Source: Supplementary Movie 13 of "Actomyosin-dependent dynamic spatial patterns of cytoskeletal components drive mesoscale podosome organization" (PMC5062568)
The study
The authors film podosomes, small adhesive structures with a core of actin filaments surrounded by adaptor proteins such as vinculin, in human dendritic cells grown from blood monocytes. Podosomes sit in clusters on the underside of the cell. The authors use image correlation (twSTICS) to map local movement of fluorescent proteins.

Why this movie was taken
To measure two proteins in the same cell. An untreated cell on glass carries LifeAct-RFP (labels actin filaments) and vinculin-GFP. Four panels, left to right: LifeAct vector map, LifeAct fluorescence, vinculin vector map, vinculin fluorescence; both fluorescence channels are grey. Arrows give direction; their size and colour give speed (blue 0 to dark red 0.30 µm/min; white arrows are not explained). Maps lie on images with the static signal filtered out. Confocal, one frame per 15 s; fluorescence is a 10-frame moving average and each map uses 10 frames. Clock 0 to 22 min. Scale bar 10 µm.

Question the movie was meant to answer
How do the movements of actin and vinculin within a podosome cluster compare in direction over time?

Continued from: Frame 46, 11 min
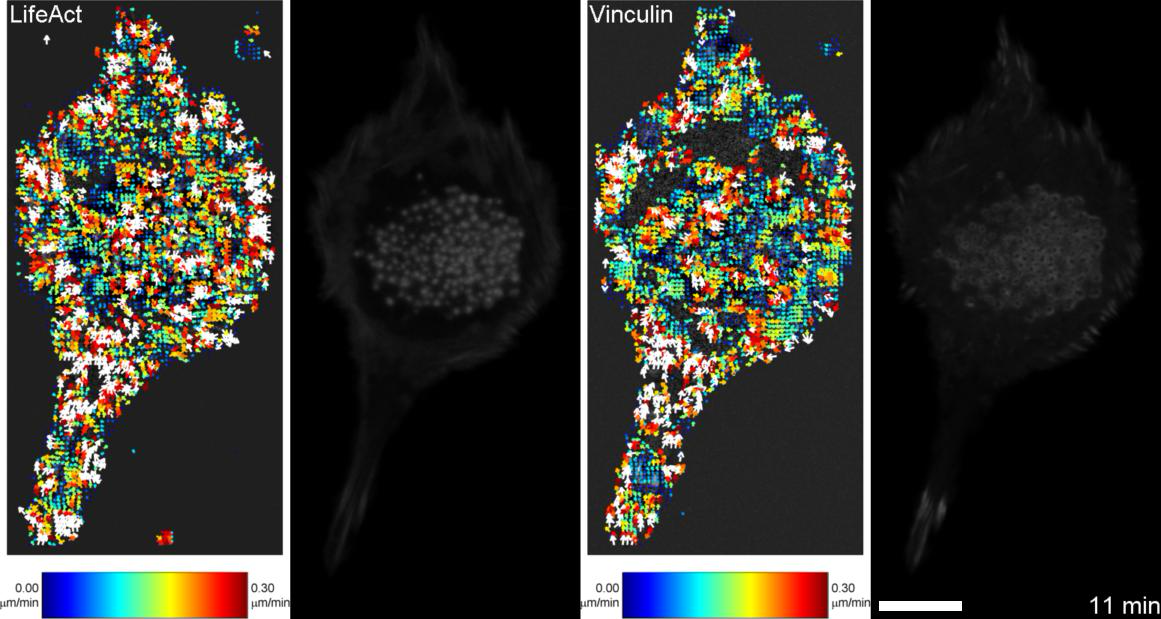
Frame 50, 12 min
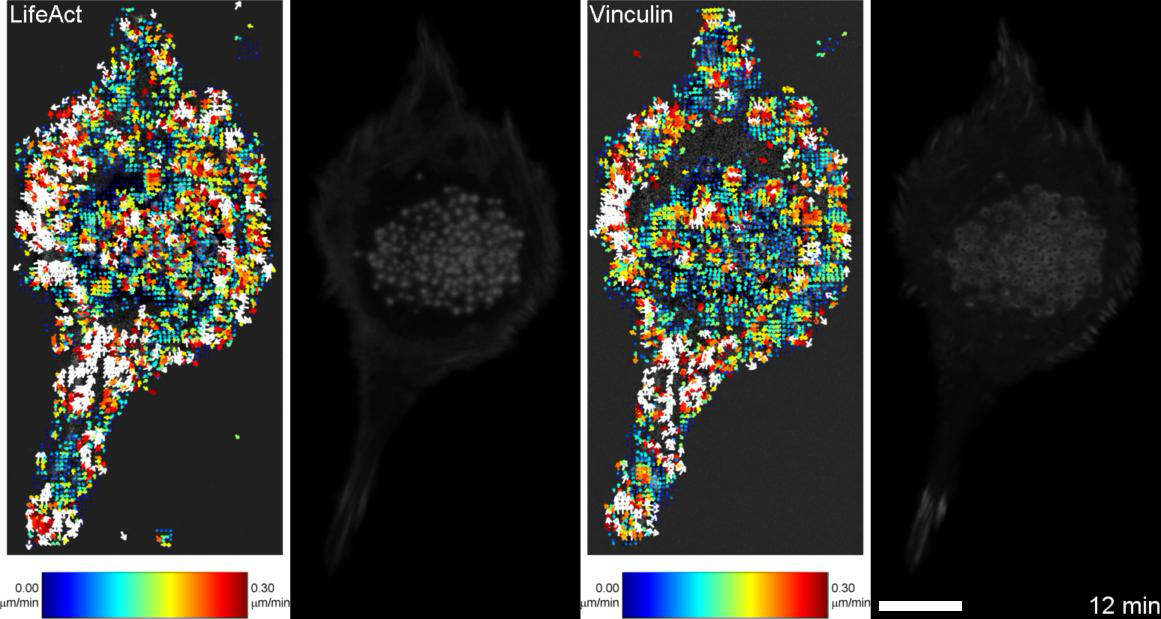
The tail-side margin of the cell is now retracting, and this dominates the movement maps. Its edge moves inward by roughly 0.4–0.8 µm in about a minute, in LifeAct and vinculin alike. Fast LifeAct vectors merge there into a broad band, with a denser vinculin patch inside it. The shared burst therefore reports cortex and adhesions being drawn in, probably by myosin tension in the marginal bundles with adhesions giving way; force was not measured. LifeAct's activity extends farther down the margin than vinculin's. On the far edge, LifeAct's burst peaks and then narrows.

In the cluster, podosome loss has largely stopped at about 190–195 µm², and the stranded core brightens slightly. LifeAct's fast groups shrink and vinculin keeps only small fast patches, mainly in its apical half. Core and ring patterns shift in similar directions at 51% of sites, still about twice chance.

LifeAct rebuilds at the tail base, supporting the idea of a brief lull, and vinculin stays fast there. LifeAct slows along the mid-tail while both proteins remain fast at the tip, so movement is not uniform along the tail.

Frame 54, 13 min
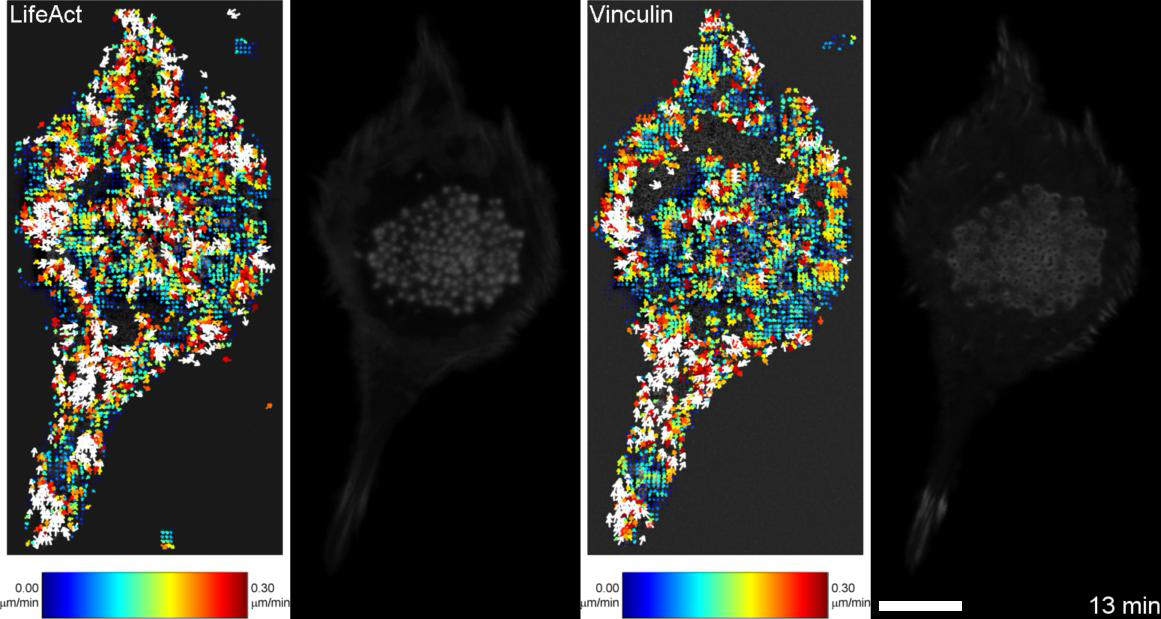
The tail-side margin keeps retracting, its middle and lower parts now following the upper part inward. The large vinculin streak at its lower end fades, so the cell is letting go of an adhesion there. As the edge settles, LifeAct's broad marginal band shrinks in steps to a compact patch beside the cluster plus a narrow strip leading into the tail base. Vinculin's patch contracts to much the same site but stays fast, probably where adhesions are still being dragged or dismantled.

In the cluster, actin becomes agitated again. Fast LifeAct vectors build across the middle, where cores are crowded and bright, then scatter. Vinculin gains only a small fast group in the apical, tail-side part, and most rings stay slow. Core growth or filament pulling can thus resume without moving the rings equally fast, although their directions agree at 55% of sites against 25% by chance. The cluster is no longer shrinking.

At the apex, LifeAct speeds up along both flanks and vinculin joins late, mainly on the far one. Fast vinculin also extends farther down the tail and thickens at its tip, without visible shortening.

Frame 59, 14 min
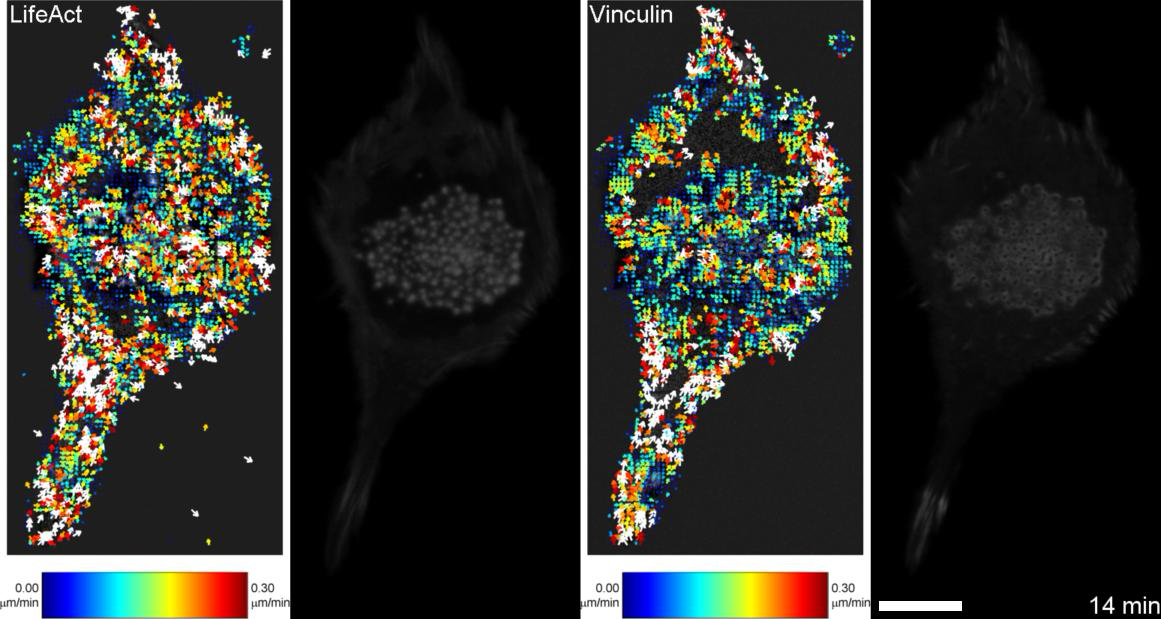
Retraction of the tail-side margin slows toward completion, leaving a straighter edge closer to the cluster. The lower vinculin streak is nearly gone and the edge there has moved in by nearly 2 µm since 9 min. Both proteins' compact fast patches on that margin fade together, as expected once the adhesion has released and the cortex comes to rest. On the upper far margin, LifeAct is already fast and later thins, while vinculin builds up and remains fast. Adhesions there may respond late to actin pulling, but pooled maps cannot prove that order.

The cluster starts to regrow on its tail side: small cores with rings reappear there and the area rises to about 210 µm², so the earlier podosome loss is partly reversible. LifeAct's fast vectors shift toward the far and lower half, then become patchier, and vinculin's apical, tail-side group disperses. Core and ring patterns shift in similar directions at 68% of sites, against 27% by chance. The stranded core dims in place.

The tail base stays active in both proteins, while LifeAct's fast patch at the tip thins although vinculin's streaks remain, so movement eases there without adhesion release.

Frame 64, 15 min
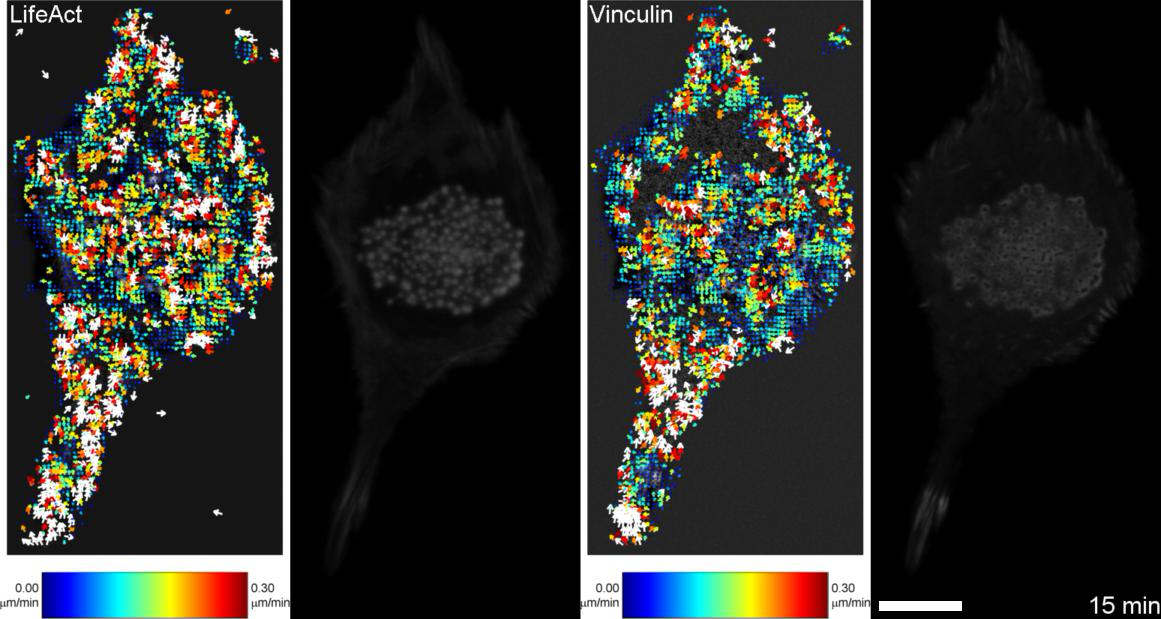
The cluster rebuilds podosomes along its apical, tail-side flank, reaching about 220 µm², and its vinculin becomes more mobile there. Fast LifeAct vectors leave the far, lower part, concentrate near the middle, then spread toward the apical half. Vinculin gains small fast groups, late, on the tail-side, apical flank, so assembly of new rings as well as filament pulling may produce them. Near the far, lower rim, LifeAct and vinculin begin to dim together inside the cluster while rim cores there brighten, as if neighbouring podosomes were weakening and strengthening in groups. The stranded core fades almost completely without moving, so it dissolves rather than rejoining.

On the upper far margin, vinculin's burst breaks up. LifeAct builds a strip lower on that edge, beside the cluster, which then narrows; vinculin shows no equally dense patch. The tail-side margin has nearly stopped retracting and LifeAct slows along it.

At the tail tip, both proteins speed up again while vinculin's streaks remain, supporting repeated loading without release. LifeAct thins at the tail base. Across the cluster, actin and vinculin directions agree at 59% of sites, about twice chance.

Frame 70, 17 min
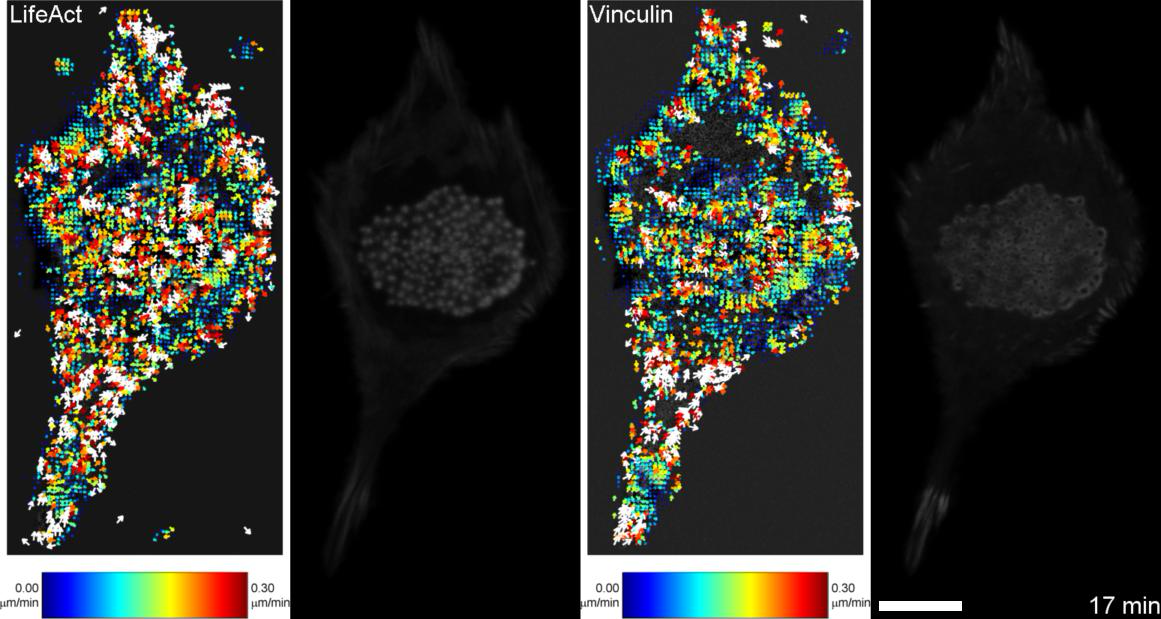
A group of podosomes inside the far, lower rim dims together and starts to recover. LifeAct there falls by about 40% from its level at 14 min, reaching its minimum near 16.5 min, and vinculin falls by about a quarter at the same time, while the rim cores and rings around it stay bright. The two proteins also show a patch of similar moderate speed near this rim. Coordinated weakening of neighbouring cores with their rings explains this; it resembles the in-phase actin and vinculin oscillations reported in dendritic-cell podosomes (PMC10202956).

Elsewhere fast LifeAct vectors gather in the middle and far half, then scatter, and vinculin's few fast patches give way to moderate speeds, so the two become more alike in speed. Their patterns shift within 45° at 62% of sites, against 25% by chance. The cluster also fills in on its tail side, back to about 233 µm².

In the cortex, LifeAct speeds up at the upper far shoulder and stays fast, while its bursts beside the base of the apex and along the lower far margin rise and fade. Vinculin shows no equally dense patches, so the cortex is less tightly coupled.

Both proteins slow at the tail tip, where vinculin's streaks persist.

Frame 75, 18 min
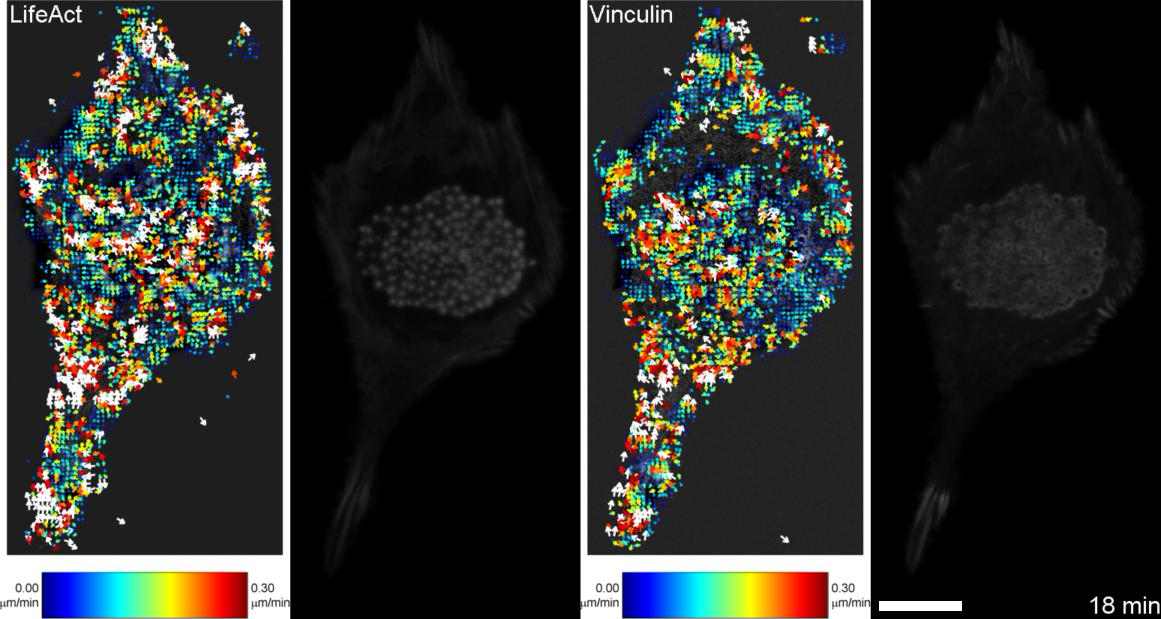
The dim patch inside the far, lower rim refills with cores and rings, actin and vinculin recovering together, so it was a passing dip and not loss of the adhesions. The moderate-speed patch both proteins shared there breaks up as it refills. Just beyond the far rim a new podosome assembles: a core brightens steadily at one spot about 1 µm outside its neighbours and gains a vinculin ring, while vectors around it stay slow, as in-place assembly would predict.

Fast movement withdraws to the middle and tail side of the cluster. LifeAct's fast vectors form a broken band there, while vinculin's patch builds on the apical, tail-side flank, where cores and rings start to thin again. The patches overlap only partly, so tension may engage some podosome groups more than others, and rings coming apart could add to vinculin's vectors. Actin and vinculin shift in similar directions at 59% of sites, about twice chance.

At the tail base, both proteins speed up again, then vinculin thins more than LifeAct. LifeAct also rebuilds at the tip while vinculin changes little, and it stays fast along the upper far margin without an equal vinculin match.

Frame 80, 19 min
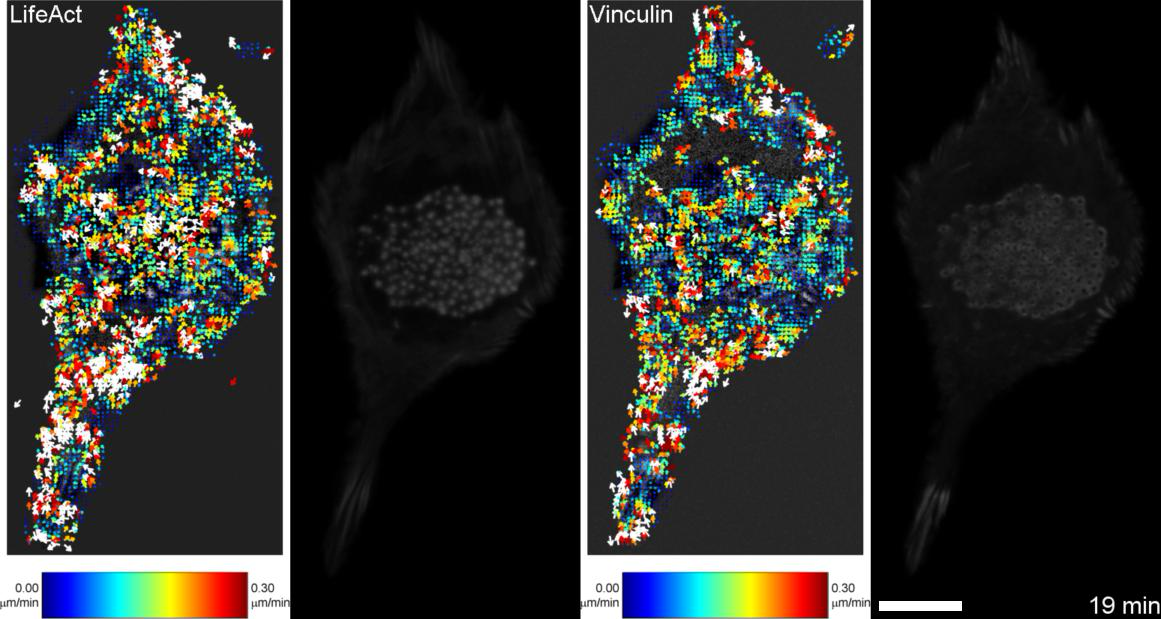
The cluster loses podosomes on its tail side a second time. A hollow opens at the tail-side flank as cores there shrink to faint spots and vinculin dims with them, bringing the area down to about 213 µm². The far half, including the patch that had dimmed earlier, stays filled, and the new far-rim core keeps brightening at the same place, so assembly and loss proceed on opposite sides.

LifeAct's broken band regroups repeatedly around the middle and ends as scattered fast groups. Vinculin's apical, tail-side patch breaks up into mostly moderate speeds. In the lower cluster, LifeAct vectors slow where bright spots appear in the static-filtered image; cores there may be gaining or losing actin in place, a change that need not produce flow. Core and ring patterns still shift within 45° at 60% of sites, against 26% by chance.

The strongest shared movement is at the lower margin beside the tail base: LifeAct's fast patch loosens at the junction, then rebuilds as a dense strip, and vinculin develops a smaller fast patch at much the same place. Myosin tension on the marginal bundle is a likely cause. LifeAct stays fast along the upper far margin with only patchy vinculin matches.

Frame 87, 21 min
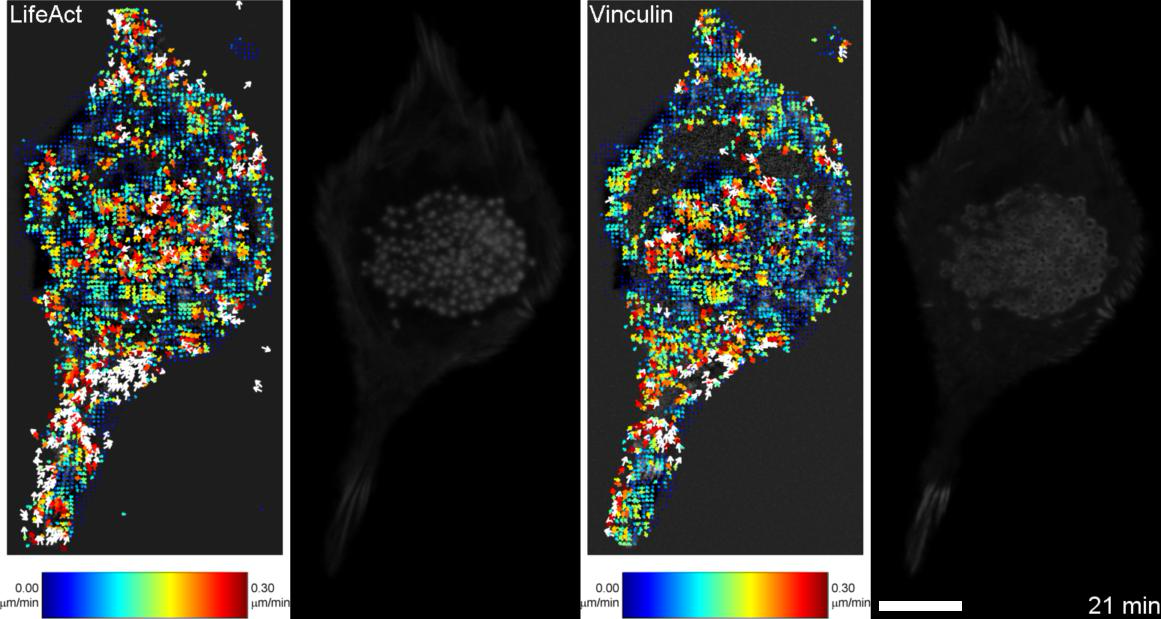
Podosomes continue to disappear from the cluster's tail side while actin gathers in the far half. The area falls to nearly 195 µm², and the apical, tail-side part breaks into a few separate cores with clear rings. Vinculin regains fast vectors in this same tail-side part midway, lasts through several maps and then loosens slightly, so the burst coincides with podosome loss; rings dissolving or shifting are a likelier source than rings merely pulled in place. LifeAct brightens in the apical, far part among crowded cores but moves mostly at moderate speed, with scattered fast spots around the middle. Beyond the lower rim, two small cores with vinculin become distinct, so the cell is also starting podosomes outside the old outline.

Core and ring patterns shift in similar directions at 67% of sites, against 30% by chance.

LifeAct's long-lasting burst along the upper far margin fades in steps, and its tail-side shoulder patch largely disappears, so cortical movement eases there. Beside the tail base, both proteins stay fast along the lower margin, the most sustained shared activity. At the tip vinculin slows while LifeAct remains fast and the streaks persist.

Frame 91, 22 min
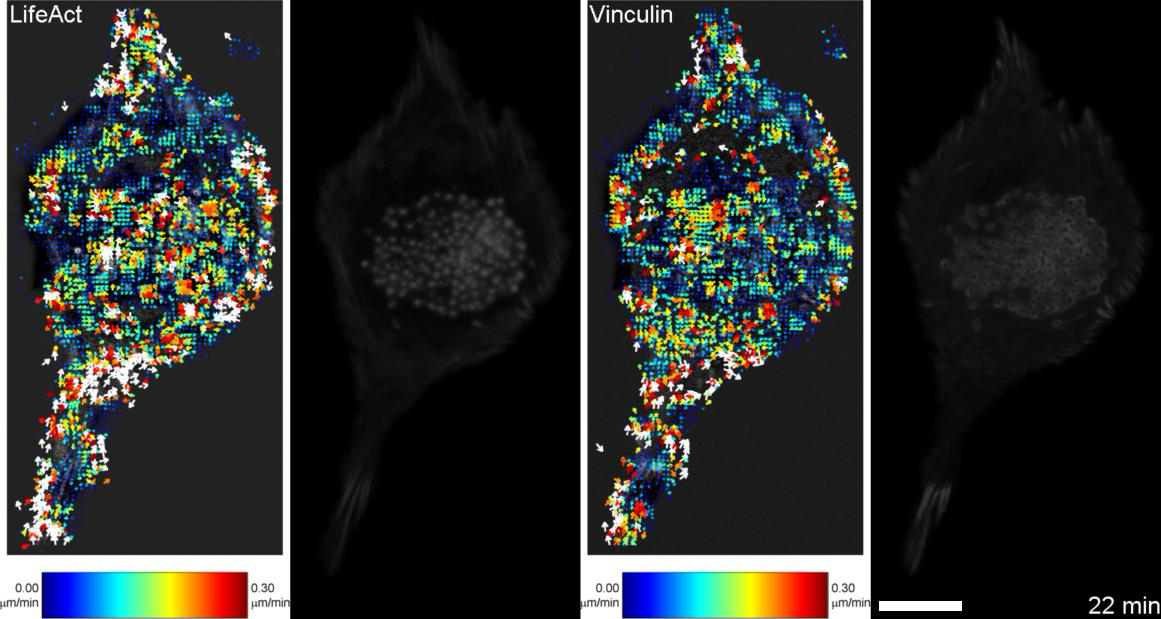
The cluster ends smaller and shifted in weight toward its far half, although it is still anchored. Tail-side podosomes keep thinning, leaving separated cores, a gap opens inside the lower rim, and the area falls to about 185 µm². Crowded bright actin persists in the apical, far part. The core that had assembled beyond the far rim fades, so even new podosomes last only minutes.

LifeAct's fast vectors in the middle break into scattered groups, and one compact patch forms late in the tail-side part, beside a rim core that stands out in the static-filtered image. Vinculin's fast patch there gives way to mainly moderate speeds toward the apical side, and far-half rings stay mostly slow. Directions still agree at 51% of sites, about twice chance.

LifeAct's burst on the upper far margin rebuilds, and its lower far patch also densifies, with little vinculin match. Beside the tail base both stay fast, though vinculin thins. At the tip vinculin speeds up again beside fast LifeAct, without the tail shortening.

Local, recurring tension together with one-sided podosome turnover explains this best. Actin and vinculin share direction more often than speed alone suggested, so their coupling is partial but real.

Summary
The dendritic cell grips the glass with one podosome cluster and with vinculin streaks at its margin, apex and tail tip. In other work, polymerizing cores push on the membrane, vinculin binds ventral filaments and myosin IIA sits mainly on dorsal filaments linking neighbours (PMC6858452). Here the cluster persists for 22 min but is remodelled, mostly on its tail side.

From about 4 min the apical, tail-side shoulder thins; by 9 min it has collapsed, leaving one stranded core that dissolves in place by about 16 min. The cluster shrinks from about 245 to 190 µm² by 12 min, regrows to about 233 µm² by 17 min, then shrinks again to about 185 µm². The tail-side margin retracts by roughly 1–2.5 µm between 10 and 15 min, with loss of a vinculin streak; this is the shared burst seen there at 12 min. Meanwhile actin fills and widens the tail base, tail-tip streaks brighten until about 12 min, and the tail does not shorten.

The core-and-ring pattern creeps only about 0.04 µm/min, well below most vectors, so the arrows mainly report redistribution among podosomes. Tension is my inference, since force was not measured.

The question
Actin and vinculin move in similar local directions throughout, without one flow across the cluster. Over 2.5 min steps, neighbouring core and ring patterns shift within 45° of each other at 58% of sites, against 27% for shuffled sites, and at 86% where both shift more than about 0.1 µm. The agreement disappears when the two are compared 3–4 min apart. Slow brightness changes in the two proteins also coincide site by site (correlation about 0.9, and none between different sites). In other dendritic cells, actin and vinculin intensities likewise oscillate in phase (PMC10202956).

Speed is matched less well. LifeAct vectors are faster than vinculin's in the cluster at almost every time, and their fast regions overlap only partly. Agreement falls less when vinculin is taken a minute after actin than a minute before, which hints that vinculin follows, but ten-frame averaging prevents a firm lag.

These values come from the fluorescence patterns, because individual arrows are too crowded to read reliably; the arrow axes show only a weak agreement in the same sense. Signal crossing between channels could inflate the match and should be excluded with single-label cells.

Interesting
First, podosome loss on the tail side begins about 6 min before the nearby margin retracts. Loss of podosome anchorage may let that edge give way, or both may follow one signal such as local contractility. Confidence is high in the order, low in the cause; dissolve podosomes on one side with light-controlled Rho activation and watch the edge.

Second, a patch inside the far, lower rim loses about 40% of its LifeAct and a quarter of its vinculin near 16–17 min and refills by about 18–19 min, while its rim stays bright. Neighbouring podosomes probably weaken and recover as a group. Confidence is high in the event, moderate in the cause; repeat with myosin inhibition, which reduces actin flow speed in these clusters (PMC10202956).

Third, vinculin's fast tail-side patches at 6–8 and 21 min lie where podosomes are dissolving, while far-half rings stay slower. Some arrows may therefore report disassembly and not transport. Confidence is moderate; photoconvert vinculin in such patches and test whether it moves or simply vanishes.

